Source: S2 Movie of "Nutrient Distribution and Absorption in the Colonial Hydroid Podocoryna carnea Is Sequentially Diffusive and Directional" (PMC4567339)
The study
The authors feed one polyp of an otherwise undisturbed colony an artificial pellet (egg white, brine shrimp homogenate and Texas Red conjugated albumin) and follow the fluorescent label through the colony. Polyps are joined by stolons, fluid-filled canals whose lumens are lined with digestive cells; together the stolons form the hydrorhiza.

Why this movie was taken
To see the label inside stolons at higher magnification and at different times after feeding. It shows a small region of the hydrorhiza of one colony (strain P3, no drug treatment described) at 100X. The clip opens with a DIC image of the stolon network, followed by fluorescence images of the same field in separate segments at 1.5, 10 and 12 hours post-feeding (hpf), marked by printed labels. Red is Texas Red albumin. Images were taken at 6 frames per minute (10 s apart) within segments; the segments are not continuous with each other. Scale bar 50 µm.

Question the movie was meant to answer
Where is the label in these stolons at each time filmed, what form does it take, and does it move?

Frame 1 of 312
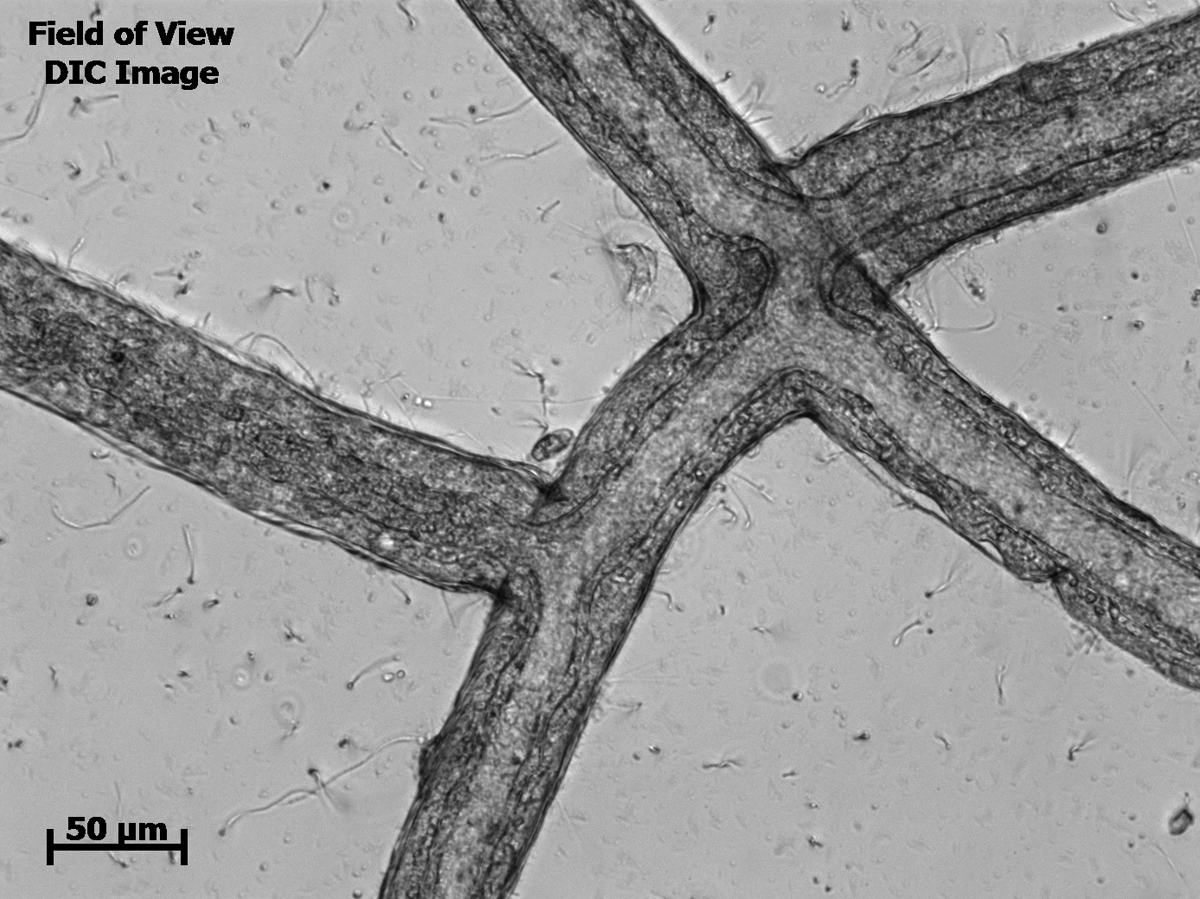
The stolons here form a small piece of the colony's shared gut: living tubes that join and branch, so that fluid from a fed polyp can reach tissue far from any mouth. In hydroids generally, each tube has a chitinous perisarc outside, then ectoderm, a thin mesoglea, and an endoderm of digestive cells facing the lumen. Contracting polyps push fluid and food particles back and forth through the canals, and endodermal flagella probably help stir it. The digestive cells can take up material by endocytosis and finish digestion inside vesicles.

At this moment, most canals are open. A paler lumen, roughly 20 µm wide, runs between thick, granular walls and continues through the central junction, so these branches appear to share one fluid space. The stolon joining from the left shows no clear lumen along most of its length; it may be narrowed or closed, or its canal may lie outside the focal plane. The granules in the walls suggest vesicle-rich cells, but DIC cannot identify their contents.

A single still shows neither flow nor label. The Texas Red albumin will test whether food protein stays in the lumen fluid, travels as particles, or enters the lining cells, and when.

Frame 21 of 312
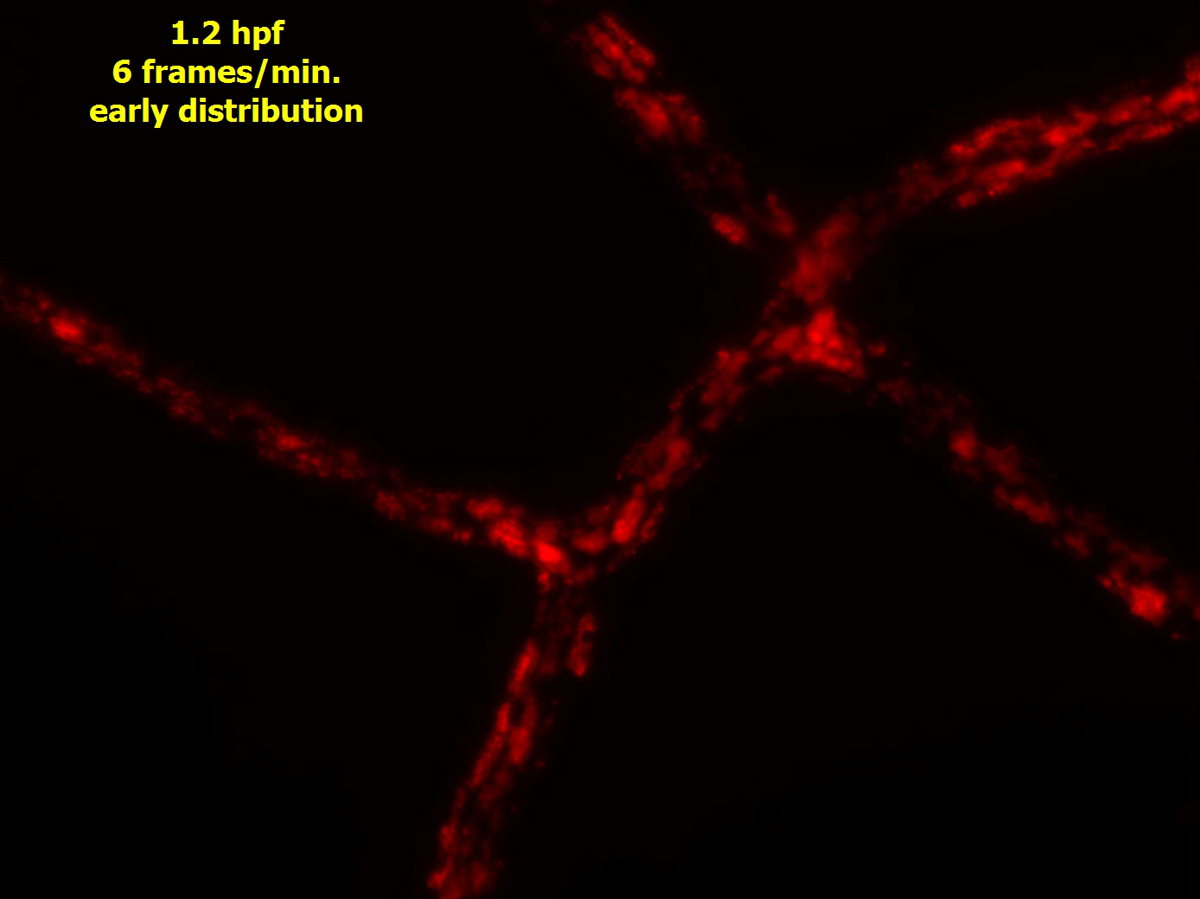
By 1.2 hours after feeding (the printed label), food protein has reached every stolon in this field, so gut fluid from the fed polyp has already served this part of the network. The Texas Red albumin is not an even glow filling the canals. It sits in irregular clumps, many about the size of a cell or smaller, along the inner part of each tube, while the outer tissue stays dark.

In the upper right and lower stolons the clumps form two rows beside a dimmer centre, as expected if digestive cells lining the lumen have begun taking up label, probably into endocytic vesicles. At the junction, though, label also lies over the open canal; this could be lining cells above or below the lumen, or food particles in the fluid. One fluorescence image cannot separate these: carried particles should shift between frames, captured label should stay put.

The left stolon carries label too, so it was probably narrowed or out of focus earlier rather than permanently closed.

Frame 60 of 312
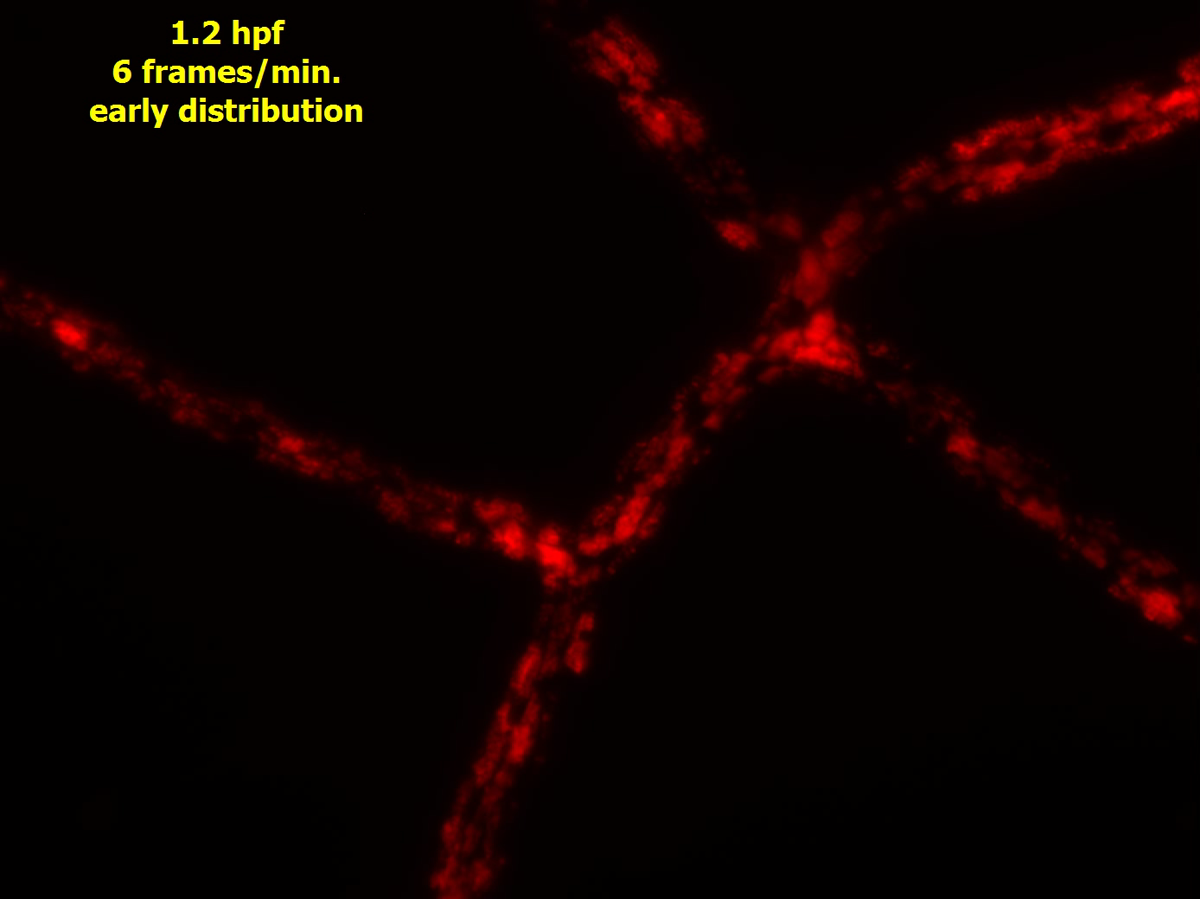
Food-laden gut fluid arrives in pulses while the lining holds its own share of the food protein. At 10 s per frame, a soft Texas Red glow fills the upper left and lower right canals for about a minute, clears, then returns briefly three more times at intervals of 90 to 100 s. That regularity is what rhythmic pumping by polyps outside the field would produce; in this species polyp contractions drive fluid into and out of the stolons (PMC3743812).

Coarser loads travel too. A compact mass crosses the main junction within 20 s, a streak shows once in the outer upper left stolon, and a dense mass about 40 µm long fills the width of the lower right canal for about 30 s and is gone by the next capture. The clumps there look the same afterwards, so little of that load stayed behind.

Along every stolon the individual clumps keep their shapes, neighbours and order for these 6.5 minutes, shifting by only a few micrometres as the tissue flexes. Label in the fluid should have been rearranged, so these clumps, including those over the junction, are probably in or on the lining. Endocytosis fits, but particles stuck to the cell surface would look similar.

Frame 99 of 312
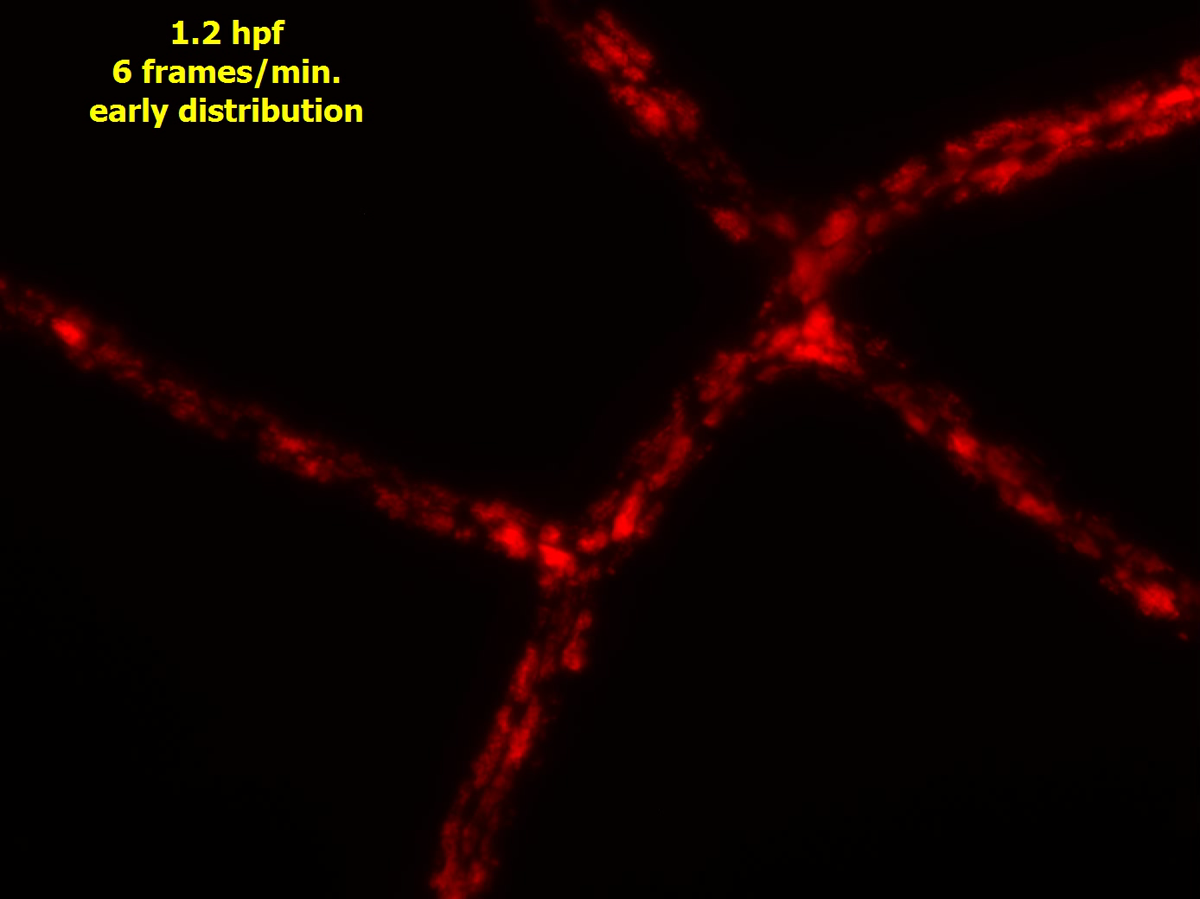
A load of food has paused inside one canal, and the lining there probably captured part of it. A dense mass of Texas Red albumin about 50 µm long appears in the upper right stolon just beyond the junction, with only a small bright spot at its inner end 10 s earlier. It shortens slightly but is present in every capture for about 80 s, so it is one lingering load rather than repeated passages. A fainter, granular remnant lasts about another minute. The mass is probably packed food particles left in slack fluid; its direction of entry is unclear.

After it clears, the wall label where it lay stays about a third brighter than before, and its clumps are more distinct, while the lower right and connecting stolons are unchanged. A general change in focus or exposure would not do that, so label was probably taken up or stuck there, although a local shift of the wall into focus remains possible.

Soft pulses of labelled fluid continue in the other canals, mostly 90 to 100 s apart, and one has just brightened the lower right, connecting and upper left stolons. Wall clumps keep their order throughout.

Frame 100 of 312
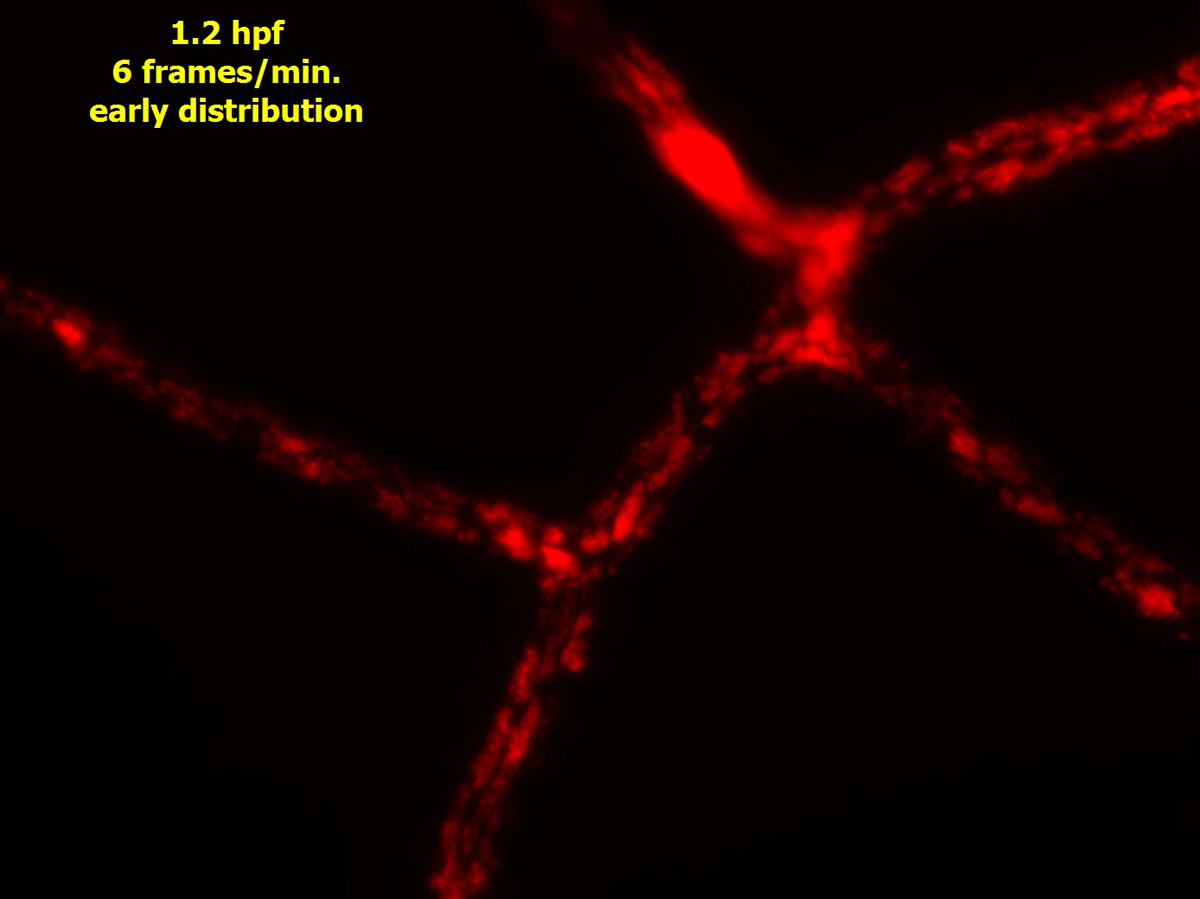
A fresh load of food-rich gut fluid has entered the upper left stolon within one 10 s interval. A dense, smooth-edged mass of Texas Red albumin now fills that canal just short of the junction, where there were only dim, scattered clumps, and a broad band of label links it to the upper part of the junction. Endocytosis could not deliver this much so fast, and clumps in the other stolons stay sharp, so a focus change does not explain it. Bulk flow, probably driven by polyp contractions, does.

The band stops short of the other stolons, whose clumps keep their order. The lower right stolon has dimmed near the junction, so its brightening was brief, probably a passing pulse. Whether that fluid moved into the upper left stolon, or a new slug came from beyond the field, cannot be told at this sampling. The upper left wall clumps are blurred, perhaps by stretching of the tube, motion, or glare from the slug.

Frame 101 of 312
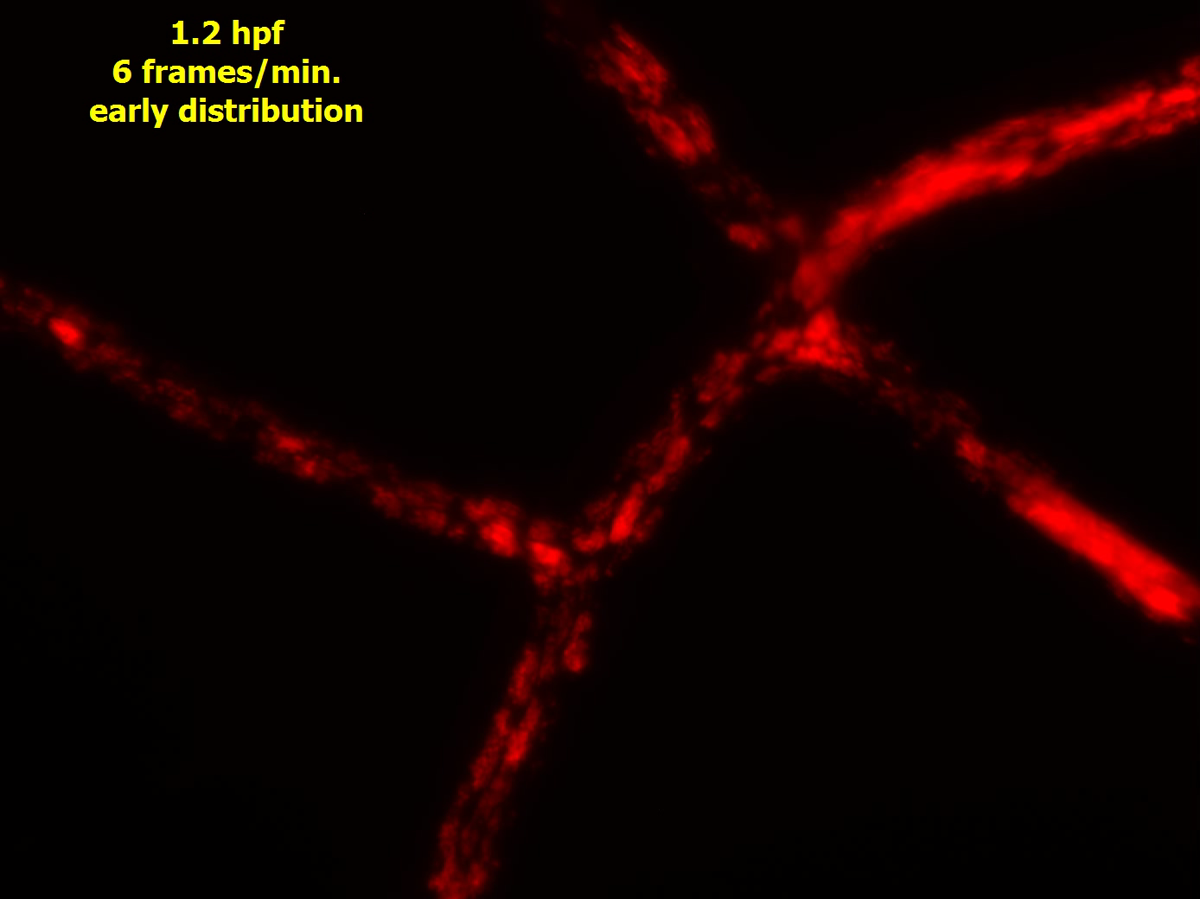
Bulk flow has redistributed the food-rich fluid within one 10 s interval. The dense Texas Red mass has left the upper left stolon, and a broad, streaky band now runs from the upper junction well into the upper right stolon. The simplest reading is that the same fluid crossed the junction between these two canals, though unseen exchange with fluid beyond the field is possible.

The lower right stolon has also filled, but only farther out. Dim, separate clumps still lie between that mass and the junction, so it may have entered from the far end, or crossed the junction unseen between captures.

The wall clumps of the upper left stolon are distinct again, so their blurring was temporary and the lining kept its label as the slug left. The lower stolon barely changes. At the inner end of the left stolon the clumps slide together about 5 µm away from the lower junction, keeping their order, although no slug is visible beside them. The lining there has probably been pulled or has contracted as pressure shifted. Fluid is therefore moving through some branches at a time, probably set by local pressure differences from contracting polyps or stolons, past label that moves only with the tissue.

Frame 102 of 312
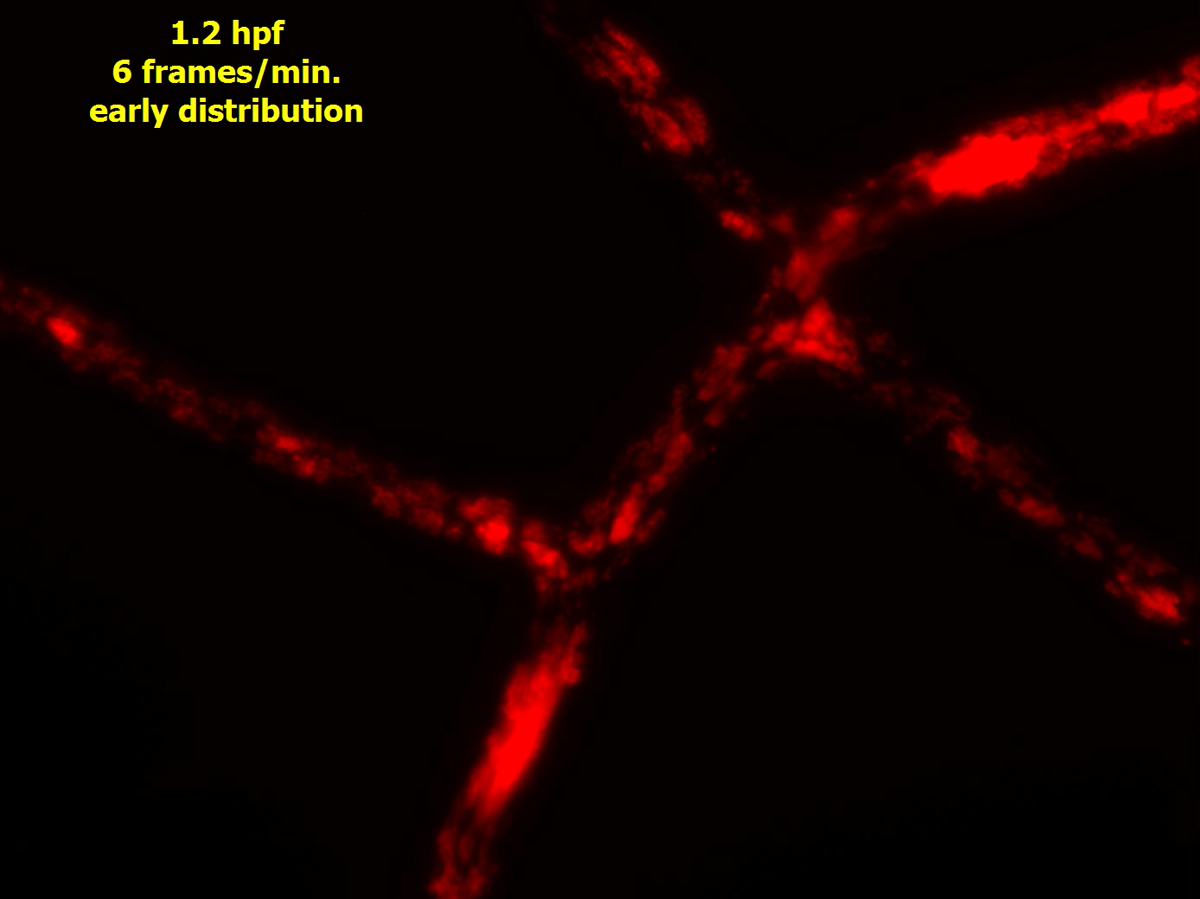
The colony's gut fluid is still being shunted between canals, and the lining keeps its own label as the fluid passes. Within 10 s the lower right stolon has lost its dense fill of Texas Red albumin. Separate wall clumps show where it lay, including the same one at its former inner edge, so most of that label was in the lumen and had not been taken up. The brighter patch left farther out could be wall label or residue.

The lower stolon now holds a dense mass just past its junction. It could be the same fluid, but the connecting stolon shows no trace of a passage, so entry from beyond the field is equally possible.

In the upper right stolon, the streaky band has given way to a compact, ragged-edged mass, with another bright stretch farther out. The streaks were probably particles moving during the exposure, and this mass is probably packed food particles that have slowed or paused. Clumps in the left and upper left stolons hardly change.

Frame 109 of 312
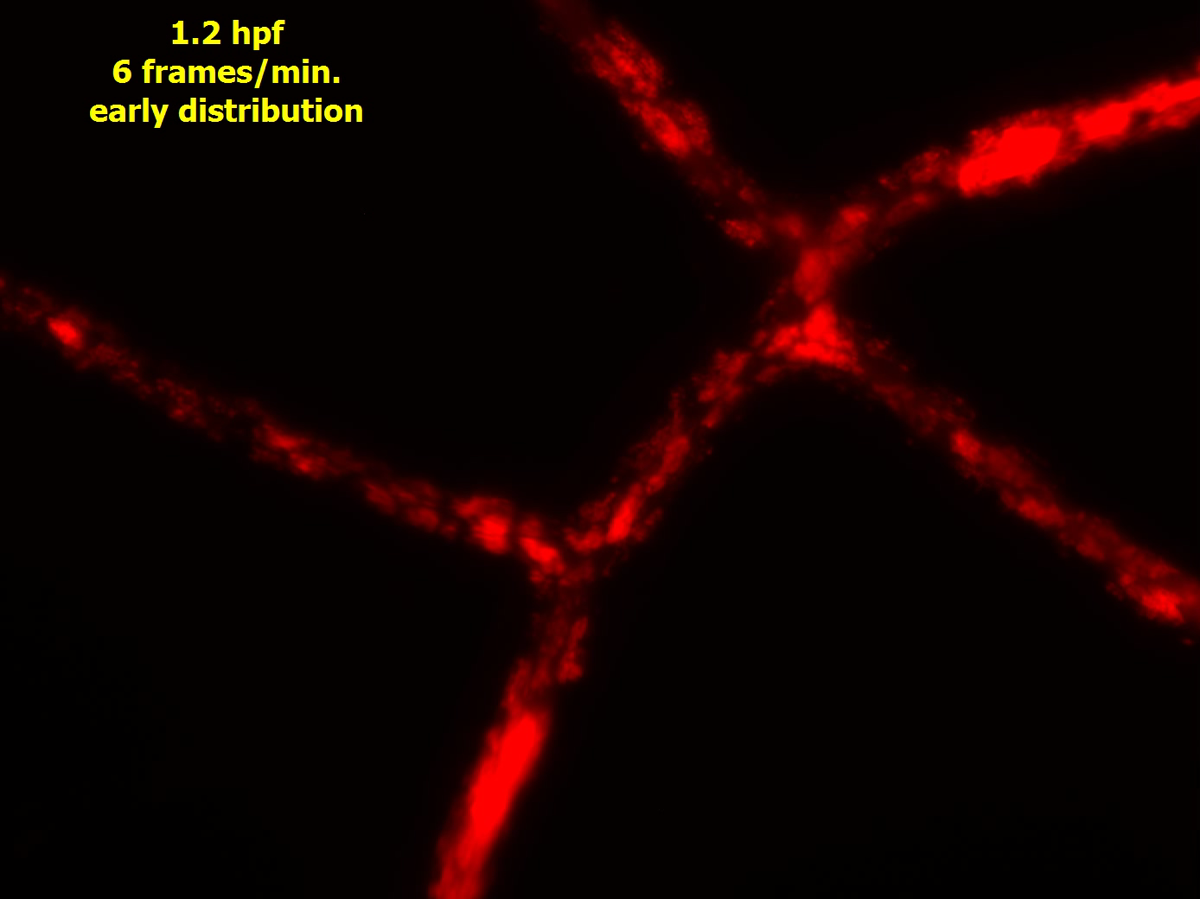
Food-rich fluid is now moving back and forth in the lower stolon rather than simply passing through. The dense Texas Red mass slides away from the junction, edges back, disappears for roughly 40 s, then returns farther out. The clumps between it and the junction hold their pattern throughout, and the connecting stolon never fills, so this slug probably leaves and re-enters from the far end. That makes far-end entry the better reading of its first arrival too. Reversing flow is what rhythmic polyp contractions elsewhere would produce.

The upper right load stays for the full 70 s or so. It spreads back toward the junction for 10 s, sheds some label there, then draws outward again, so it is probably packed food in nearly slack fluid that is rocked to and fro.

The living tube moves as well. In the left stolon the clumps next to the lower junction slide about 11 µm toward it in 20 s, then back by about 12 µm over the next 50 s, always in the same order. The lining there is being stretched and shortened, by its own muscle fibres or by fluid pressure. Late on, a softer glow spreads between clumps in the lower right and upper left stolons, probably another pulse of dilute labelled fluid.

